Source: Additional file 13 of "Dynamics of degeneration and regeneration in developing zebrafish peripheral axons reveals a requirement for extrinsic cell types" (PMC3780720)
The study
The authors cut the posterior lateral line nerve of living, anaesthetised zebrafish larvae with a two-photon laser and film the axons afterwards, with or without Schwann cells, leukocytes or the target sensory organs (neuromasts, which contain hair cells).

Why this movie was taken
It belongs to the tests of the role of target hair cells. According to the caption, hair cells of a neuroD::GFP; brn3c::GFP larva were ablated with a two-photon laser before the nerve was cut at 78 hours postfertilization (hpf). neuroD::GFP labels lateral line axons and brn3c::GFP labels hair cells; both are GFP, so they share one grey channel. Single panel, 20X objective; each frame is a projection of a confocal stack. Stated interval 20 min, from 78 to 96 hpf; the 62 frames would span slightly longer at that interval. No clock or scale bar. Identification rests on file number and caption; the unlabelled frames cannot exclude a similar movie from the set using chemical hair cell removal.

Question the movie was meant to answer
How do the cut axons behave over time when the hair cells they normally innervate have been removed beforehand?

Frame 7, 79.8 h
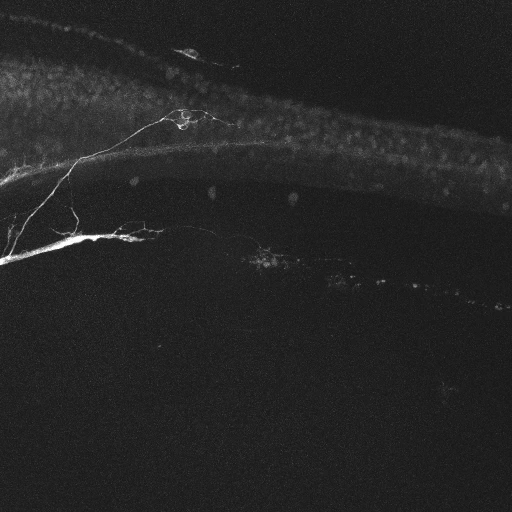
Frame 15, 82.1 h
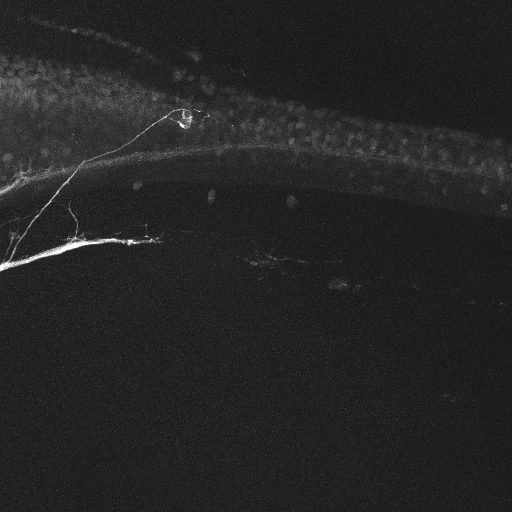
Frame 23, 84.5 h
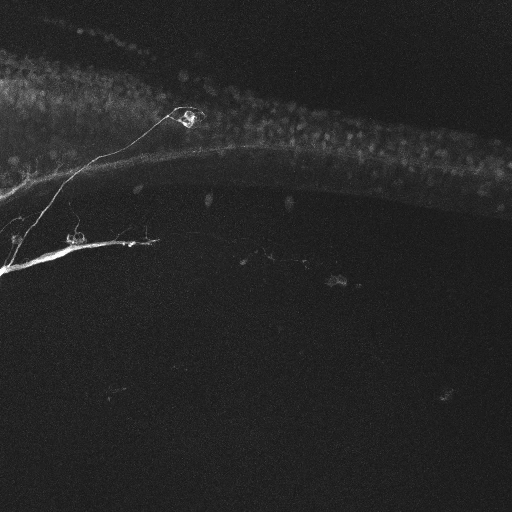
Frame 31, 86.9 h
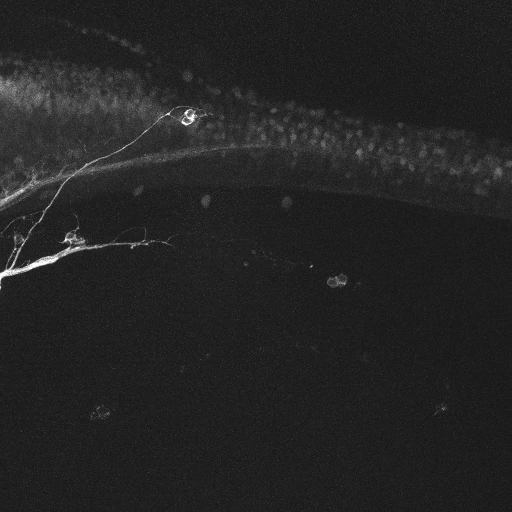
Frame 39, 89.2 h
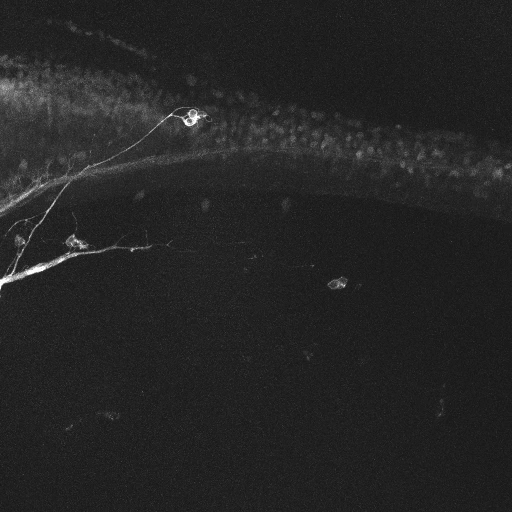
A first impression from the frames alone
Probable hair cells mature where the nerve has degenerated and no axon visibly reaches them. Seen: a faint patch at a fixed site brightens while neighbouring axon debris disappears. It resolves into two adjoining rim-bright bodies by about frame 18 and keeps brightening to the end, with no visible axon contact. Established: brn3c::GFP marks hair cell membranes, and supporting cells can divide to give hair cell pairs. Inference: GFP-making hair cells are differentiating or regenerating without visible innervation. That contrasts with the copper-treatment result cited in the notes, where loss of the ganglion prevented most regeneration. A brief denervation, cells already committed before the cut, or an axon too thin to detect could explain the difference.

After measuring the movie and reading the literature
Hair cells appear beside a degenerated nerve
In one zebrafish larva whose sensory nerve was cut, one faint patch beyond the cut became two bright hair-cell-like cells over 18 hours with no nerve fibre seen touching them, an outcome the authors already report for this system.

What is missing comes first: these files have no hair-cell-only colour, no lineage or division marker, no image before ablation, and no label that excludes thin axons. New formation without innervation therefore cannot be shown here.

What is seen is real. At the 1 neuromast site in view beyond the cut, in one larva, a faint granular patch lies below the distal nerve from the first frames. After the nerve fragments, its integrated brightness rises 6.7-fold between frames 7 and 61 at a nearly fixed place; empty regions give almost nothing. It resolves into two rim-bright bodies by about frames 18-24 and ends with a thin, bundle-like process. The nearest detected axon-side signal is 25 pixels or more away in sampled frames, and 84 at frame 61. A thin fibre persists nearby, so the region is not free of axons.

Hair cell identity is inferred from likeness to the brn3c::GFP cells in Figure 5 and S7. The patch predates nerve loss, so the cells may have been committed while innervated, or may be injured cells recovering label. The dorsal neuromast, which keeps its nerve, brightens too, but its box includes axons, so it is a weak control. The stump boxes were contaminated and do not add support.

It repeats in 2 of 5 other movies opened. In S6 the authors' arrowhead marks a new cell as the nerve fragments, judged by eye. In S12 one neuromast, already present at the start, rises about threefold and then dips slightly; a second appears only weakly. S8 and S17 had no usable neuromast, and S7 was not scored.

The source paper already states that innervation does not influence survival, differentiation or regeneration of hair cells, and reports normal number and timing of returning cells after copper plus nerve cutting. Only this undescribed pair is left, so novelty is low. The possible contrary study, PMC7612129 and its commentary, was not opened; at juvenile stages innervation does become necessary.

One caution: supplement files and captions are misaligned. S9 and S10 hold the velocity graph, S14 and S15 fit captions 16 and 17, and S12 matches the copper panel of Figure 6. Sparse regrowth in this movie, unlike Figure 6C, fits caption 15 (no Schwann cells, copper) at least as well as laser ablation. That is inference; S11 and S16 were not opened.

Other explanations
These are partly overlapping, so figures do not sum to one. 1) Cells committed before the cut and only accumulating GFP: about 50% as the detailed origin within the main explanation; patch and tuft present from the first frames. 2) Bleached or injured hair cells recovering: about 15%; for, patch and tuft predate the rise; against, the early patch is granular and bodies become defined later. Not excluded. 3) A fine, undetected axon contact: about 15%; a thin fibre lies near, but no detected pixel within 25 px in sampled frames. 4) Macrophage holding debris: about 2%; debris fades while the fixed object brightens 6.7x. 5) Focus, drift or gain: about 2%; shape resolves and frame mean is flat.

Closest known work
Nearest, opened: PMC3780720 itself; same lines, same cut, same conclusion; left as new is only this one undescribed neuromast. PMC2637426 (opened): hair cells begin to reappear about 12 h after drug treatment and recover by 48 h; nerve not cut. PMC12824826 (opened): innervation becomes necessary at juvenile stages and denervated neuromasts have fewer hair cells; different stage. PMC9789251 (opened, no match for denervation terms). PMC7612129 (not opened, opening of abstract seen) and commentary PMC9290075 (not opened; title says age and afferents influence hair cell regeneration): possibly the contrary result the first reader meant; untested.

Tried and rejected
Stump and NM2 boxes are contaminated by the nerve: the stump box fell from 102 to 34 (frame 41) then rose to 55, and NM2 began negative, so neither supports parallel brightening numerically. S12 first neuromast was already visible at frame 1; its signal rose 4096 to 13041 at frame 19, then fell to 11183 at frame 27. S12 second: 0 to frame 13, then 3-32 px, fluctuating, close to nerve debris and frame edge. The S6 crop was offset, so S6 is judged by eye. S8 showed no hair cells ahead of the axon, but its treatment and label are uncertain. Literature searches returned mostly nerve-intact work.

